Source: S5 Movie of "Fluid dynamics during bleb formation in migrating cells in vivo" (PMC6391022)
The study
The authors film primordial germ cells inside living zebrafish embryos to ask where the material that fills a bleb (a rounded protrusion of the plasma membrane) comes from, and whether cell volume changes as blebs form.

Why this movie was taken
It is the flow analysis of one polarized, migrating germ cell, with no blebbing inhibitor. The transgenic line has mCherry on the germ cell plasma membrane (red); injected gfp-nanos3'UTR mRNA gives GFP in the cytoplasm (grey). Single panel, spinning-disk confocal, 63x objective. Arrows are computed by the BioFlow software from the GFP signal in consecutive images: they point in the direction of the estimated motion, and their colour gives speed, from blue (low, 0 µm/s) to red (high, about 0.4 µm/s in the related figure). 6 frames, one every 2 s; printed clock 00:00 to 00:10, read as min:s. Scale bar 5 µm. The exact embryo age is not stated for this movie.

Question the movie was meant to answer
Does the cytoplasm move while the cell changes shape, and if so where, in what direction and how fast?

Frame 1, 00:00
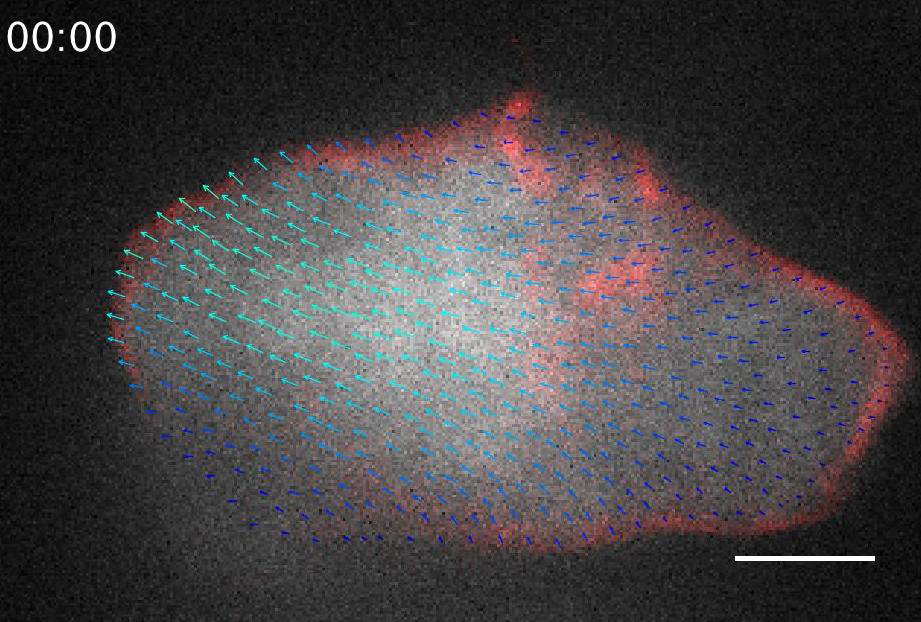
This is a zebrafish primordial germ cell migrating through a living embryo, with mCherry marking its plasma membrane and GFP filling its cytoplasm. In other work, these cells advance mainly by blebbing: actomyosin contraction raises internal pressure, the membrane detaches from the cortex or the cortex breaks at the front, and cytoplasm pushes the membrane outward before a new cortex assembles beneath it. The open question is whether a bleb fills with cytoplasm drawn from the rest of the cell or with fluid entering across the membrane. GFP motion tests the first idea, although it cannot by itself exclude water entry.

The cell is already polarized, about 28 µm long, and its cytoplasm is estimated to move toward one broad, rounded end, probably the leading edge. Flow estimates there and through the GFP-rich cell body are intermediate, roughly 0.15–0.2 µm/s, and fan outward at the front margin; at the opposite end, where mCherry outlines a thick rim, they are near the bottom of the scale. This difference suggests streaming inside the cell rather than the whole cell drifting, but the outline in one frame cannot show whether the front is expanding or a bleb is growing. The brightest GFP zone in mid-body probably includes the nucleus, which GFP can enter, so arrows there may report nuclear movement as well as cytoplasm. The mCherry patches behind it may be membrane folds or internal membrane.

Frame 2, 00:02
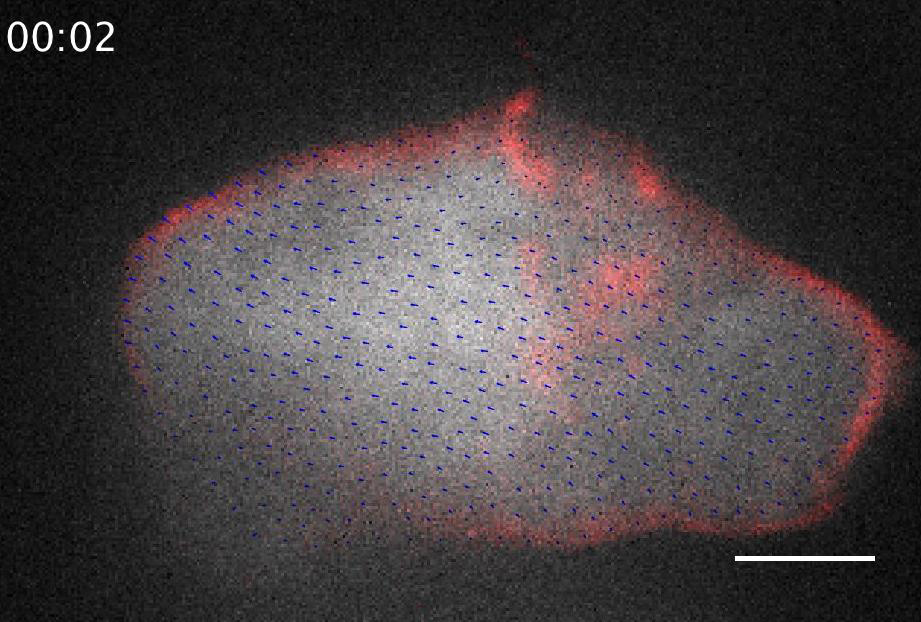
The forward flow of cytoplasm has almost stopped. Flow estimates across the front half have dropped from about 0.15–0.2 µm/s to near the bottom of the scale, though the small remaining vectors still point mostly toward the front. The whole cell body slows together, without a return flow. Each set of arrows compares two consecutive images, so the lull could belong to the 2 s before this frame or the 2 s after it.

The front does not advance. The mCherry outline there instead sits about 0.2–0.3 µm further in, and the rear rim has moved inward by about 0.2 µm, while the membrane spike on the cell's flank stays in place. The shifts are close to the resolution, but because they point inward at both ends they suggest that the cell is tightening slightly rather than drifting. GFP is somewhat brighter inside the front lobe, consistent with cytoplasm having moved in, though focus or cell thickness could also brighten it.

Probably the contractile cell is holding its cytoplasm against a front that still resists, but neither myosin nor pressure is reported here. mCherry looks sharper along one shoulder of the front; it marks membrane, so it cannot show whether actin cortex lies beneath.

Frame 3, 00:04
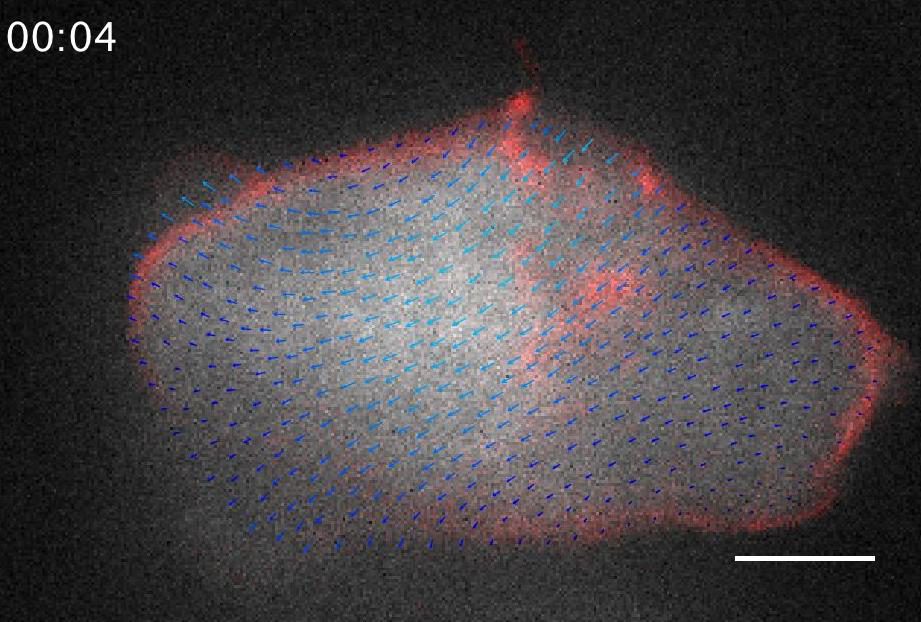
The germ cell starts a bleb on one shoulder of its front. A faint mCherry dome, roughly 3–4 µm wide and 1–2 µm high, now lies outside the previous margin, with weak GFP inside it. Cytoplasm points outward there at about 0.1–0.15 µm/s, and forward flow has resumed through the cell body at similar speed while flow in the rear stays slow. The lull in the arrows therefore lasted only one frame.

The dome rose about 1 µm within 2 s, faster than the local arrows indicate, so the smoothed flow estimate probably misses the fastest expansion. Local cortex detachment or rupture is the likely trigger, but cortex is unlabelled. The bright mCherry line at the bleb's base has moved about 0.5 µm inward as the dome moved out, so the old margin and the new membrane are separating. The line could be membrane left on a recoiling cortex, or membrane at another depth. In other work on these cells, actin flows away from a forming bleb while cytoplasm moves into it (PMC7588466), which would fit.

The rear rim has also come in, now about 0.4 µm from its starting place, so the cell draws in at both ends as the bleb opens. Not all of the flow feeds this bleb: much of the central stream veers toward the opposite side of the front. Internal cytoplasm is moving, but water entry is not excluded.

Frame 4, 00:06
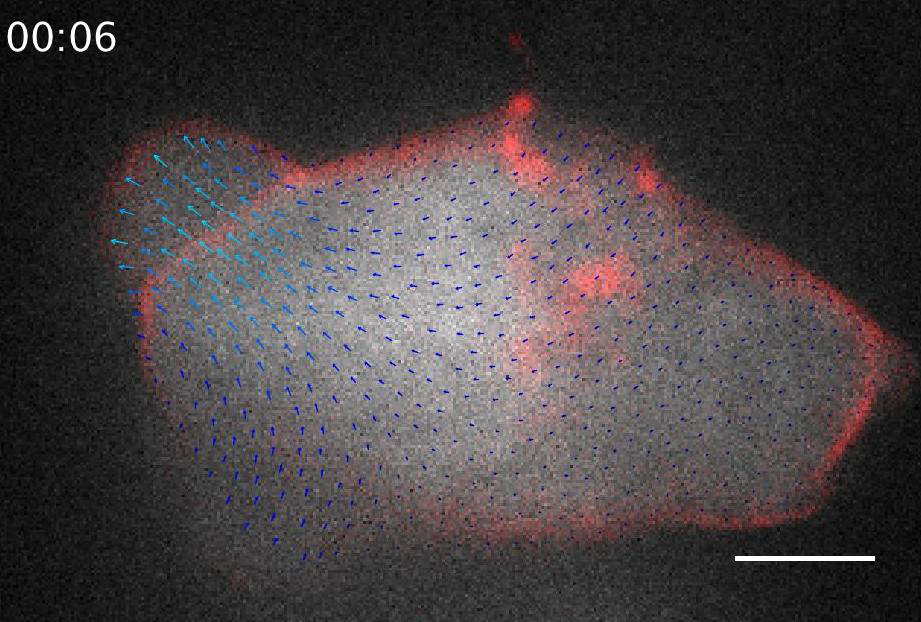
The germ cell inflates the bleb into a full lobe, and cytoplasm from the front half now converges on it. The mCherry dome has widened to roughly 6 µm and stands about 4 µm above its base line, or about 3 µm beyond where the margin lay before the bleb. Its edge advanced about 1–1.5 µm in 2 s, or 0.5–0.75 µm/s, while the arrows in and below it read only about 0.15–0.2 µm/s, so they still underestimate the expansion.

Flow is fastest across the bleb's base and inside it. The stream that had veered to the opposite side of the front has turned toward the bleb, while flow in the central body has slowed and the rear interior is nearly still. Probably the open bleb is a local low-pressure outlet, drawing mainly on nearby cytoplasm. The old front margin beside the bleb and the rear rim each shift slightly further inward.

The mCherry line persists at the base, dimmer in its middle, and has moved inward again by about 0.6–0.9 µm while cytoplasm streams outward across it. It therefore does not travel with the flow, which argues against motion blur and suits membrane held on old cortex. In other blebbing cells, membrane invaginations form at the bleb base next to leftover actin cortex (PMC13213987), so a fold is also possible. GFP is clearly dimmer in the bleb than in the cytoplasm just behind it, which could reflect a thinner lobe or dilution, so water entry remains untested.

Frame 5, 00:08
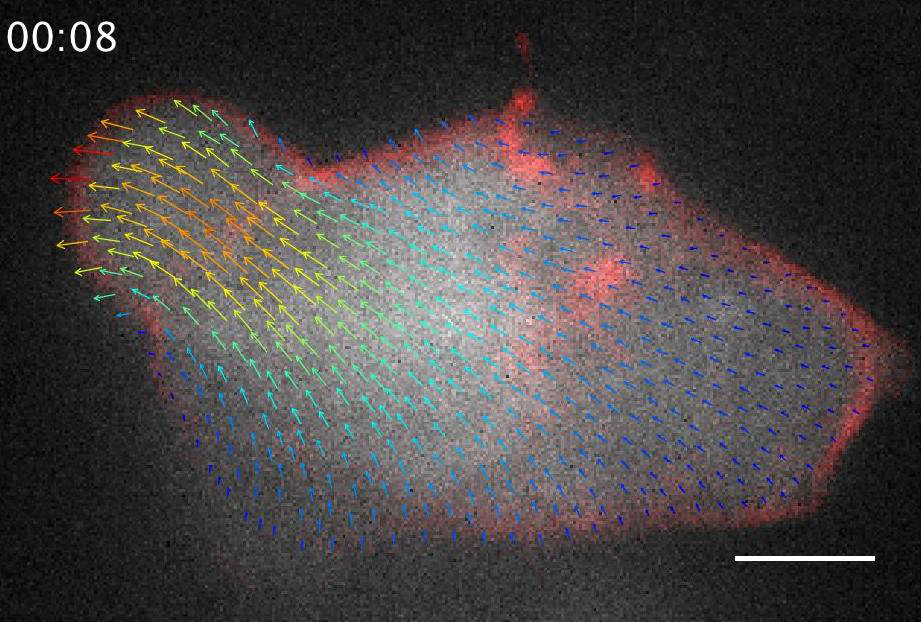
The germ cell now drives cytoplasm into the bleb along a stream that reaches deep into the cell body. Flow rises to about 0.3 µm/s through the neck and approaches 0.4 µm/s at the tip. It falls to roughly 0.15–0.2 µm/s in mid-body, and even the slow rear now points toward the bleb. The supply therefore extends beyond the nearby cytoplasm I emphasized at 00:06.

The bleb edge advances about 1 µm in these 2 s, no faster than before, but the lobe is broader, so its area in this plane grows by about 13 µm², more than the roughly 10 µm² of the previous interval. Stronger inflow thus coincides with faster filling. The rest of the cell shrinks around it: the front margin beside the bleb draws in by about 0.4 µm, and the rear rim now lies about 0.6 µm inside its starting place. That fits a contracting body supplying the bleb, although a change of tilt or focus could contribute.

The mCherry line across the base has mostly broken up, leaving a patch in the neck; probably the remaining barrier there is opening or being swept away. GFP in the bleb has risen closer to that of the adjacent cytoplasm, which favours cytoplasmic filling over lasting dilution, though a thickening lobe would also brighten, and some water entry remains possible.

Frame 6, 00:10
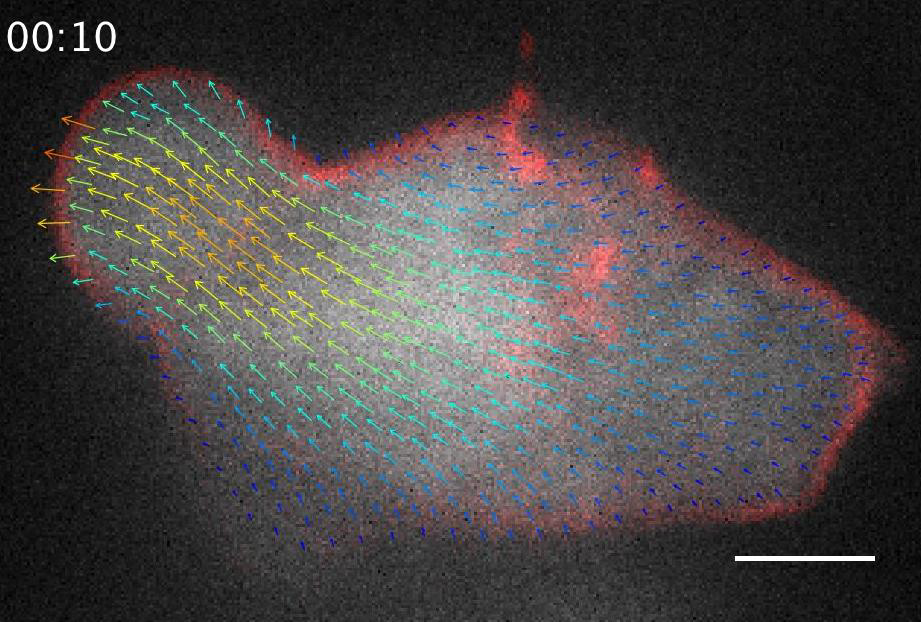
The germ cell keeps filling the bleb, but its expansion is slowing. The edge advances about 0.5–1 µm in 2 s, its area gain eases to about 10 µm², and estimated flow at the tip falls from near 0.4 to about 0.3 µm/s, so arrows and membrane now roughly agree. Flow weakens on the bleb's upper side but stays near 0.3 µm/s through the neck.

Meanwhile, faster flow spreads backward: mid-body cytoplasm reaches about 0.2 µm/s and much of the rear interior about 0.1 µm/s, all toward the bleb. The mCherry patch behind the bright mid-body zone has shifted nearly 1 µm forward since 00:00, which confirms forward movement of the cell's contents without relying on the arrows. The rear rim has come in about 0.7 µm over the same time and the front margin beside the bleb more than 1 µm, so both ends probably donate volume. In this plane the bleb has added about 34 µm² and the rest of the cell has lost about 18–20 µm², leaving the section some 5% larger.

The neck patch has nearly gone, leaving a wide passage. The bleb's mCherry rim looks sharper, probably because it moves less during exposure; cortex reassembly remains unseen.

GFP in the bleb is now almost as bright as in the adjacent cytoplasm. This and the inward flow support filling by existing cytoplasm. The unmatched area could come from cell parts above or below the plane or from water entry, which one section cannot separate.

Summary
Zebrafish germ cells are known from other work to advance by blebbing: actomyosin contraction pressurizes the cytoplasm, and membrane bulges where the cortex detaches or breaks. Here, a polarized cell starts with estimated forward cytoplasmic flow of about 0.15–0.2 µm/s in its front half (00:00), which nearly stops at 00:02 without front advance; the margins at both ends sit slightly further in. At 00:04 a small mCherry-outlined dome appears on one front shoulder. By 00:06 it is a lobe about 6 µm wide, and nearby cytoplasm converges on it past an mCherry line that still spans its base and moves inward. At 00:08 that line has mostly broken up, and flow reaches about 0.3 µm/s in the neck and nearly 0.4 µm/s at the tip, as the lobe's area grows fastest. By 00:10 the neck is wide, the tip has slowed to about 0.3 µm/s, and faster flow extends toward the rear. Over the 10 s the front margin beside the bleb draws in by more than 1 µm and the rear rim by about 0.7 µm. Local cortical failure in a contracting cell probably opened the bleb, but neither cortex nor pressure was imaged.

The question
Yes: the cytoplasm moves while the cell changes shape. From 00:04 it flows into the growing bleb, fastest in the neck and tip at 00:08 (about 0.3–0.4 µm/s) and slower rearward; 00:06 and 00:10 show the same direction. The 00:02 frame gives a near-still comparison. An mCherry patch inside the cell also shifts nearly 1 µm forward, which supports the direction without the arrows. The movie clearly answers where and in what direction, but speed only partly: arrows are smoothed estimates from GFP intensity, they lagged the membrane during early growth, and whether each set describes the 2 s before or after its frame is not stated. The flow, the rise of bleb GFP almost to the level of adjacent cytoplasm, and the shrinking of the rest of the cell support filling by existing cytoplasm. In this plane the bleb gains about 34 µm² and the rest loses about 18–20 µm². One cell in one optical plane cannot measure volume or exclude water entry.

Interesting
1. An mCherry line persists across the bleb base at 00:06 and fragments by 00:08, just as flow strengthens. It moves inward by well over 1 µm between 00:02 and 00:06, against the outward cytoplasmic flow. It could be membrane left on old cortex: in these germ cells actin flows away from a forming bleb (PMC7588466). It could also be a membrane fold, like those found at bleb bases in other cells (PMC13213987). The line and its motion are clear; its identity and role are uncertain. Imaging F-actin and membrane together in fast 3D, then cutting the line by laser, would test this.

2. Strong flow spreads from the bleb's surroundings (00:06) to mid-body (00:08) and toward the rear (00:10). Pressure might relax gradually through the cytoplasm, or the widening neck might simply draw more. I am fairly confident of the sequence of arrows, not the cause. Faster imaging with tracer particles and a myosin reporter could separate these.

3. The front margin beside the bleb and the rear rim both draw in, and the inward shift begins before the bleb is visible. This suggests that contraction of the whole body, not only the neighbouring front, supplies the bleb. I am moderately confident of the movement, since a flank landmark stays put, but tilt or a focus change could mimic part of it. Fast volumetric imaging could compare volume lost with volume gained, and myosin imaging could show whether the retreat is active.

